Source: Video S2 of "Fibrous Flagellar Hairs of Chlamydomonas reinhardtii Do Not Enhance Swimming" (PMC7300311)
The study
The authors ask whether mastigonemes, nanometre-thick fibrous hairs on the flagella of this two-flagellated green alga, affect swimming. They compare wild type (cc125), a cell-wall-deficient strain (cw15) and a mutant made from cw15 that lacks mastigonemes (mstg). The caption does not say which strain is filmed here.

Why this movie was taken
It belongs to the free-swimming observations, in which speed, beating frequency and heading direction were measured. Single panel, greyscale light microscopy, no fluorescent marker; mastigonemes are too thin to be seen. Cells swam in a sealed flow chamber, with the focal plane about 100 µm above the bottom, under a 60× water-immersion objective. Recording was at 301 frames per second and about 0.1 µm per pixel (scale of this exported file not confirmed); playback is slowed 30×. There is no printed clock or scale bar in the frames seen.

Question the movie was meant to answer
How do the two flagella beat relative to each other, and what path and heading does the cell take meanwhile?

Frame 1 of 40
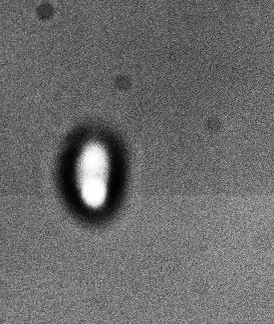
A single Chlamydomonas cell, an ovoid alga that normally pulls itself through water with two flagella rooted at its anterior end, is suspended in the chamber. In each flagellum, dynein motors slide the axonemal microtubules against one another, and the sliding is converted into bending. In the usual forward "breaststroke", known from other work, both flagella sweep back in near synchrony at roughly 50 Hz and then recover curled close to the body. At this scale viscosity dominates, so the cell advances only because the power stroke gains more than the recovery stroke loses, and a lasting mismatch between the two flagella would turn it. The experiment asks whether mastigonemes alter this propulsion, for instance by adding drag; the strain here is not stated.

At this moment the elongated body is clear, but neither flagellum can be made out, so beat phase, synchrony and which end leads are still unknown. The flagella are probably hidden by defocus or low contrast rather than absent. The two bright lobes inside probably come from light refracted by the defocused body and its chloroplast and pyrenoid. They could suggest division, but Chlamydomonas normally resorbs its flagella before dividing, so active swimming in later frames would argue against that.

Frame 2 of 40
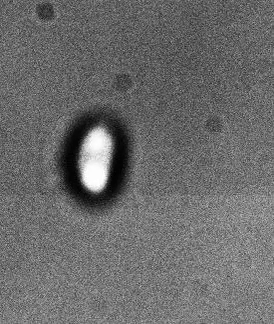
The cell is moving nearly along its own long axis, as expected of a swimmer pulling itself through viscous fluid. Its body has advanced by roughly a seventh of its visible length, so the end facing the direction of travel is probably the anterior, where the flagella are rooted. With almost no inertia to coast on, this progress would need continuing dynein-driven beating. Neither flagellum is resolved, however, so the displacement could be a net gain over several strokes or part of one, and says nothing about synchrony. Fluid drift could contribute too, though it need not follow the body axis.

The leading end has also tipped a few degrees to one side, and the path leans the same way. A brief imbalance between the flagella could cause this, as could the slow body roll that makes Chlamydomonas swim in a helix; one small tilt cannot separate them. The two bright lobes persist while the cell moves, which favours refraction over division.

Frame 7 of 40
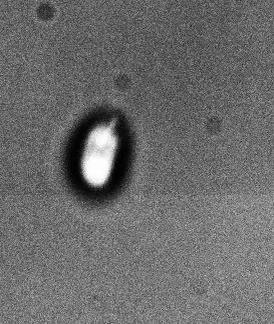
The cell is swimming by alternating strokes, surging forward and then slipping back, as expected where viscosity stops motion almost as soon as the thrust stops. After frame 2 the body advances a little further, retreats by just under a tenth of its length to its rearmost position at frame 5, then moves forward again. The surges are probably power strokes, and the slip the recovery stroke that swings the flagella ahead. A small bright strand at the leading edge at frames 4 and 5, with a faint smear in front of the cell at frame 5, fits flagella being extended, and a thin strand shows again at the leading end at frame 7. It is probably a flagellar base, supporting that end as anterior. If each frame is one 301 fps exposure, the cycle is compatible with about 50 Hz.

Net progress from frame 2 is only about a twentieth of a body length, so the earlier large advance was probably part of a power stroke rather than net gain. The anterior straightens by a few degrees at frame 4, then tips again to the same side; with the two flagella not separately resolved, unequal strokes and body rotation both remain possible.

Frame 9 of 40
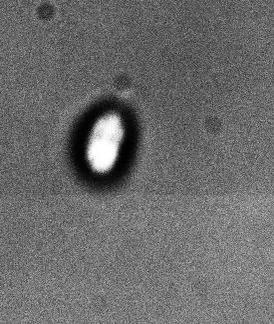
The cell makes another power-stroke-like surge that is still carrying it forward at frame 9. Its centre advances by about a sixteenth of a body length in each of the two frames, so thrust has not yet clearly fallen off. The two ends do not move together: the rear catches up at frame 8, when the body looks shorter, and the front moves ahead at frame 9, when it lengthens again. The cell therefore probably pitches out of the focal plane and back, or shifts in focus, as it swims.

The strand at the anterior shortens to a notch against the body at frame 8 and is gone at frame 9, when a faint smear appears just ahead of the cell. The flagella have probably completed their sweep and begun to fold forward, though a halo around the body could contribute to the smear.

The anterior also tips a few degrees further to the same side. That fits a turn that includes pitching or rolling, but unequal strokes remain possible because the two flagella are not resolved.

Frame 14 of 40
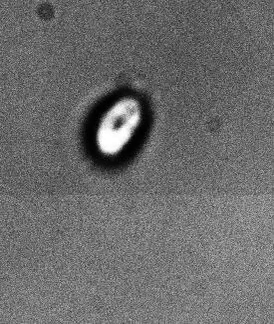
The cell completes another recovery stroke, then makes a strong power stroke that both advances and turns it. After frame 9 it slips back by roughly 7% of its length, and a faint smear well ahead of it at frame 11 fits flagella reaching forward. It stays near its rearmost position at frames 11 and 12 while a strand, probably a flagellar base, crosses the anterior edge. The strand is gone by frame 13 as the cell surges, covering over a quarter of a body length by frame 14. The interval from the earlier rearmost position at frame 5 suggests a beat near 45–50 Hz, if each frame is one exposure.

Most of the turn, over ten degrees and to the same side as before, accompanies this surge, so unequal thrust from the two flagella is plausible. A dark spot also emerges inside the shorter-looking body, suggesting roll or pitch, though a focus shift could reveal it too. The flagella remain too poorly resolved to judge synchrony.

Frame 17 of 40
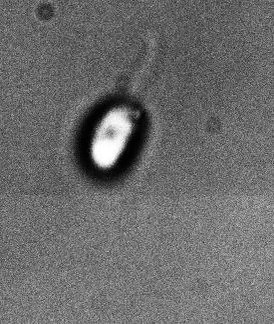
The cell is making its recovery stroke, and for the first time one flagellum is visible doing it. The body slips back along its axis by about an eighth of its length, slowing by frame 17. Meanwhile a short smear at the anterior at frame 15 lengthens at frame 16 and becomes a gently curved strand reaching well ahead of the cell. Dyneins are probably straightening the flagellum from its recovery bend, ready for the next power stroke, while its forward motion pushes the body back. This confirms which end is anterior and strengthens the stroke assignments. The rearmost position returns about five frames after the last, near 60 Hz, so this beat is shorter than the one before.

The anterior also swings back several degrees, undoing part of the last turn, so some of that turn was within-beat wobble. A small bright spot at the anterior shoulder at frame 16 could be part of the second flagellum bending through focus, or a body-surface feature. Synchrony therefore remains unresolved.

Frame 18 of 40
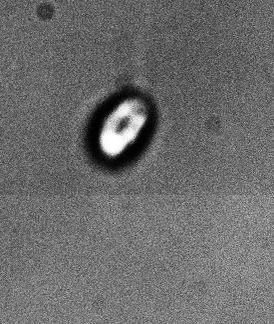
The cell has switched from recovery to a new power stroke, which pulls it forward and turns it at once. In a single frame the body advances by about a seventh of its length, roughly cancelling the previous slip, as expected when viscosity makes velocity follow thrust almost immediately. The flagellum that lay along the body axis at frame 17 is now only a faint streak leaning roughly 30° away from that axis, toward the outer side of the turn. Dynein-driven bending has probably begun sweeping it backward, too fast or too far out of focus to resolve. The small dark patch at the anterior edge is not a flagellar stub: it has stayed in place in the chamber while the cell swam up to it.

The anterior tips again by about ten degrees, to the same side as in the last surge. This supports a turn tied to the power stroke, perhaps from unequal flagellar thrust. However, the internal dark spot also enlarges and the body looks slightly shorter, so the cell may be pitching, rolling or moving through focus too. The second flagellum is still unresolved, leaving synchrony open.

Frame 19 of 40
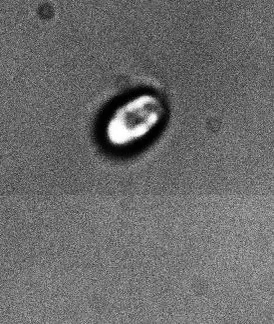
The cell is still in its power stroke, which is now turning it even more than it drives it forward. The body advances by about another seventh of its length, as in the previous frame, so thrust has not yet fallen off. The anterior swings roughly fifteen degrees to the same side, and the path leans slightly further that way than the body axis. A bright strand now hugs the outer anterior flank, running back from the anterior pole. It is probably the flagellum that reached ahead at frame 17, now swept back, so the turn accompanies the sweep of the flagellum on its outer side. A stronger or better-timed stroke there would turn the cell this way, but the partner cannot be traced for comparison.

The internal dark region widens and a second one sharpens near the anterior. The cell may be rolling or pitching as it turns, but a shift through the focal plane would do the same.

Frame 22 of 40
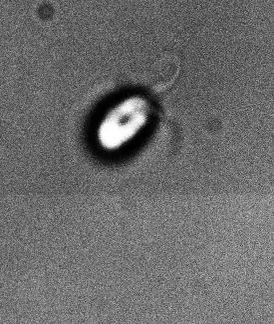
The cell has finished its power stroke and entered recovery, and both flagella can now be seen on opposite sides of the anterior pole. The body stalls at frame 20, then slips back by about a tenth of its length by frame 22, while its anterior swings back roughly ten degrees, undoing part of the last turn. The outer flagellum lies along its flank at frame 20 with a sharp bend near its base; at frame 21 it makes a tight hook and its partner a small curl. By frame 22 the outer bend is a rounder loop farther from the cell and the partner a more open arc. Dyneins are probably propagating each bend toward the tip, so the flagella unfold close to the body before reaching forward, which limits backward drag.

Both flagella recover in the same interval, as in a breaststroke, at about five frames per cycle. The partner's more open arc could mean it is ahead, though its fainter, darker look suggests it lies at another depth, so the beat plane is probably tilted, consistent with roll or pitch.

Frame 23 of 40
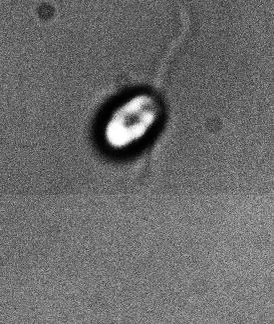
The flagellum on one side has finished recovering, yet the cell is already moving forward, so thrust now probably outweighs recovery drag. The wide arc of frame 22 has unrolled into a strand about a body length long, reaching ahead with one bend left near its tip, as expected when a bend travels outward along the axoneme. The body advances by nearly a tenth of its length, cancelling most of the last slip, with little turn.

The partner may be supplying that thrust. Its dark arc beside the anterior flank is gone, and a faint streak now lies farther back along the same side, perhaps the flagellum swept rearward. If so, the two are well out of phase, with the partner ahead. Alternatively, the extended flagellum has just begun its power stroke, and the streak is part of the body's halo or a defocused partner.

The internal dark region had shrunk during the slip and reopens as the cell moves forward. This reversal fits a cell stepping through the focal plane with each stroke better than a steady roll.

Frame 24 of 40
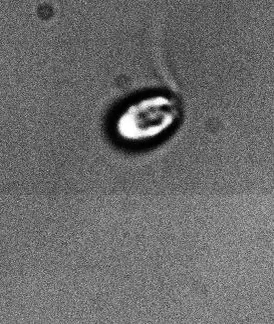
The cell is in a power stroke, and for the first time a flagellum can clearly be seen in mid-sweep while the body turns. The flagellum that reached ahead at frame 23 has probably swung, still extended, to stand roughly perpendicular to the body axis on the outer side of the turn. Sweeping it broadside gives high drag, unlike the folded recovery at frame 22. The body advances by nearly a fifth of its length, and its anterior swings over twenty degrees to the same side as in earlier surges.

A pull from this outer flagellum would turn the cell in just that direction, so unequal thrust is now better supported. The partner cannot be traced, and the faint streak beside the other flank is gone. It may already have finished its sweep, if it was ahead at frame 23, or it may be weaker or simply out of focus.

The internal dark region widens again with the surge, so the stroke probably also carries the cell through the focal plane, with some roll or pitch possible.

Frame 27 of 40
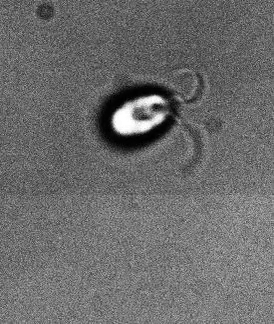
The cell finishes its power stroke and enters another recovery, this time with both flagella traceable as they bend. At frame 25 the outer flagellum lies swept back along its flank with a sharp bend already at its base, while the body gains under a tenth of its length and the anterior turns roughly 10–15° further the same way. The body then slips back by about an eighth of its length and swings back to near its frame 24 heading, so this last part of the turn was within-beat wobble.

The bends stand out from the body as small hooks at frame 26, as dyneins probably reverse the sliding pattern. By frame 27 the outer flagellum is a tight loop while its partner has already opened into a wide arc. Both are recovering, but the partner looks ahead, as it did at frames 22 and 23, although a tilted beat plane could also make the two look different. Recovery returns about five frames after the last, fitting 55–60 Hz.

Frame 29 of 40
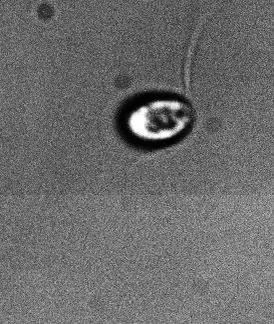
The partner flagellum starts its power stroke before the outer one, and the cell advances and turns once the outer one joins in. At frame 28 the outer flagellum has unrolled and still reaches ahead, while the partner is extended from the other flank and already angled rearward, roughly a right angle further through its swing. The body gains only about a twentieth of its length, probably because one flagellum's thrust is partly offset by the other's recovery. At frame 29 the outer flagellum, about a body length long, sweeps nearly broadside; the body gains nearly a fifth of its length and the anterior swings 15–20° to the usual side.

Frame 28 therefore supports a clear phase lead by the partner, as frame 23 hinted, though beat-plane tilt could exaggerate it. The partner is untraceable at frame 29.

The broadside posture recurs after five frames, near 60 Hz. The internal dark region closes during each slip and widens with each surge, so the cell probably moves through depth in the same forward-and-back steps as in the plane.

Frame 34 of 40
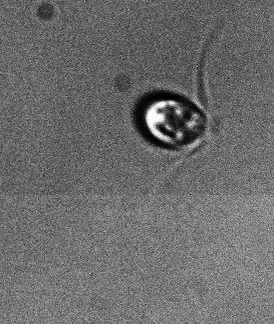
The two flagella share a frequency, with the partner still leading the outer one by up to about a frame, at most a fifth of a cycle. At frame 30 the outer flagellum is swept back while the partner seems to be forming its recovery bend. Both are hooked at frame 31, the partner's loop wider, and it opens first, at frame 32. At frame 33 the partner stands nearly broadside while the outer flagellum still reaches ahead; at frame 34 the outer is broadside and the partner swept back. Both now trace well, so beat-plane tilt explains this less well, and frame 23's advance was probably the partner's stroke. The lead looks smaller than at frame 28, however.

The body gains a tenth of its length, slips back about an eighth, nearly stalls at frame 33 as opposing forces roughly cancel, then surges by a fifth. The anterior ends roughly 10–25° further to the usual side. Nearly all of that comes at frame 30, as the outer flagellum ends its sweep with the partner already past its own, so this less opposed pull probably drives the turn, though roll may contribute. The outer flagellum's broadside posture at frames 24, 29 and 34 shows that its own beat holds steady near 60 Hz.

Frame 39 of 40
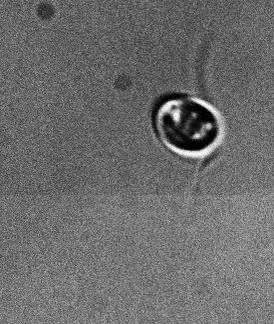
The flagella keep their common beat, but the partner's lead shrinks until the two move almost as mirror images. At frame 35 the partner lies along its flank with a recovery bend near its base while the outer flagellum is only finishing its sweep. Both are hooked at frame 36, and at frame 37 they form similar open loops, whereas one beat earlier, at frame 32, the partner had already opened wide. At frame 38 both are extended at similar angles to the body; at frame 33 the partner was clearly ahead. By frame 39 both stand near or just past broadside. The five-frame return still gives nearly 60 Hz, but the lag is not fixed. Coupling at the flagellar bases may be drawing the pair back into phase, although a changing tilt of the beat plane could contribute.

Recovery costs about a sixth of a body length before the cell stalls at frame 38. The next surge covers a quarter of a length in one frame and leaves the cell about that far beyond its frame 34 position, so power strokes still win.

The body now looks too round for its heading to be read closely. Its interior darkens with each surge and its rim reverses contrast by frame 39, so the cell is probably crossing the focal plane step by step as it swims.

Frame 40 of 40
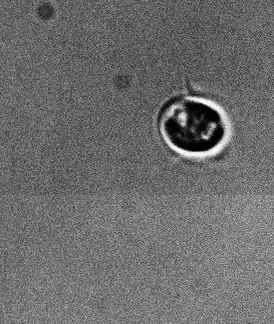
The cell is finishing its power stroke as the outer flagellum completes its sweep. The outer flagellum, near broadside at frame 39, now follows the flank near its base and only a short distal part stands away from the body, well behind its previous position. The partner's strand is gone, leaving a small dark patch beside the opposite anterior flank that may be its new basal bend, though it is too blurred to trace. The body gains only about a tenth of its length, as expected when thrust falls off toward the end of the stroke.

The outer flagellum's posture resembles frame 35, so its five-frame beat holds to the end. Whether the partner still leads cannot be told here, because the patch is the only trace of it and the two were nearly in phase at frames 37 and 38. The outline is almost circular, so heading cannot be read, and the darkened interior with its bright rim shows the cell continuing through the focal plane. Overall, the cell ratchets forward, in depth as well as in the plane, along a path turning mostly to one side. Unequal strokes, an unsteady lag and roll may all contribute to the turn, but a role for mastigonemes cannot be judged without knowing the strain.

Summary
Chlamydomonas pulls itself through water with two anterior flagella. Dyneins slide and bend each axoneme, an extended sweep pulls the body forward, and a folded recovery lets it slip back less. At this scale viscosity makes velocity follow thrust almost at once. The 40 frames span about 0.13 s if each is one 301 fps exposure.

Early on, strokes could be read only from the body, which slipped to its rearmost positions near frames 5 (about 13 ms) and 11–12 (33–37 ms) and surged between. From then on every beat took about 5.2 frames, near 58 Hz. One flagellum reached ahead at frame 17 (53 ms), and both were seen recovering from frame 21 (66 ms). The partner was clearly ahead of the outer flagellum at frame 28 (90 ms), less so at frames 33–34 (106–110 ms), and the two were nearly in phase at frames 37–38 (120–123 ms).

Net progress in the plane was about 11 µm if the 0.1 µm per pixel scale holds, or about one and a half lengths of the in-focus cell. That is close to 90 µm/s, within the 50–100 µm/s quoted for live cells (PMC7617974). The cell turned repeatedly toward the partner's side, by roughly 70° at frame 27 and probably about 100° by the end.

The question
The movie answers partly. The flagella share a frequency near 58 Hz, but their relative phase is not constant. The partner led by roughly a right angle of swing at frame 28 and by less than 50° at frames 33–34, then by no measurable amount at frame 38. Frames 32 and 37 show the same change in the recovery stroke. With five frames per beat and an uncertain body axis, the lag's size is only approximate, and synchrony before frame 21 is unresolved.

The path is a forward-and-back ratchet curving mostly to one side (compare frames 1, 14, 27 and 34), with within-beat wobble. Most of the turning comes late in power strokes, while the outer flagellum sweeps (frames 19, 24–25 and 29–30). The body's interior darkens with each surge and brightens with each slip from about frame 12, so the cell also steps through depth, and the true three-dimensional heading is uncertain. With the strain unstated, nothing follows about mastigonemes.

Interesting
1. The partner's lead shrinks over two or three beats. In pipette-held cells one flagellum normally lags the other by a much smaller, steady amount, and synchrony is sometimes lost briefly in phase slips (PMC3973360). This cell may be returning to synchrony through coupling at the flagellar bases, though a changing beat-plane tilt could exaggerate the effect. Confidence is moderate. Filming above 1,000 fps with the eyespot visible would measure the lag and show which flagellum leads; mutants with defective fibres linking the basal bodies would test coupling.

2. The turn is one-sided, but a lag alone gives each flagellum its own less-opposed interval, so net turning probably needs unequal stroke strength or body roll. Roll at the 1–2 Hz reported elsewhere (PMC7617974) would cover only about 45–95° in this movie. The rounder body and reversed rim contrast by frame 40 are best explained by the cell crossing the focal plane, though pitch or roll may add to them. Three-dimensional tracking with flagellar tracing would separate these.

3. The first complete beat took about 6.6 frames, near 45 Hz, and all later ones about 5.2. This could be one slow or weak beat, or a real rise in frequency. Confidence is low, because it is a single cycle judged from the body alone. Faster, longer recordings would test it, and varying calcium or light could probe the cause.

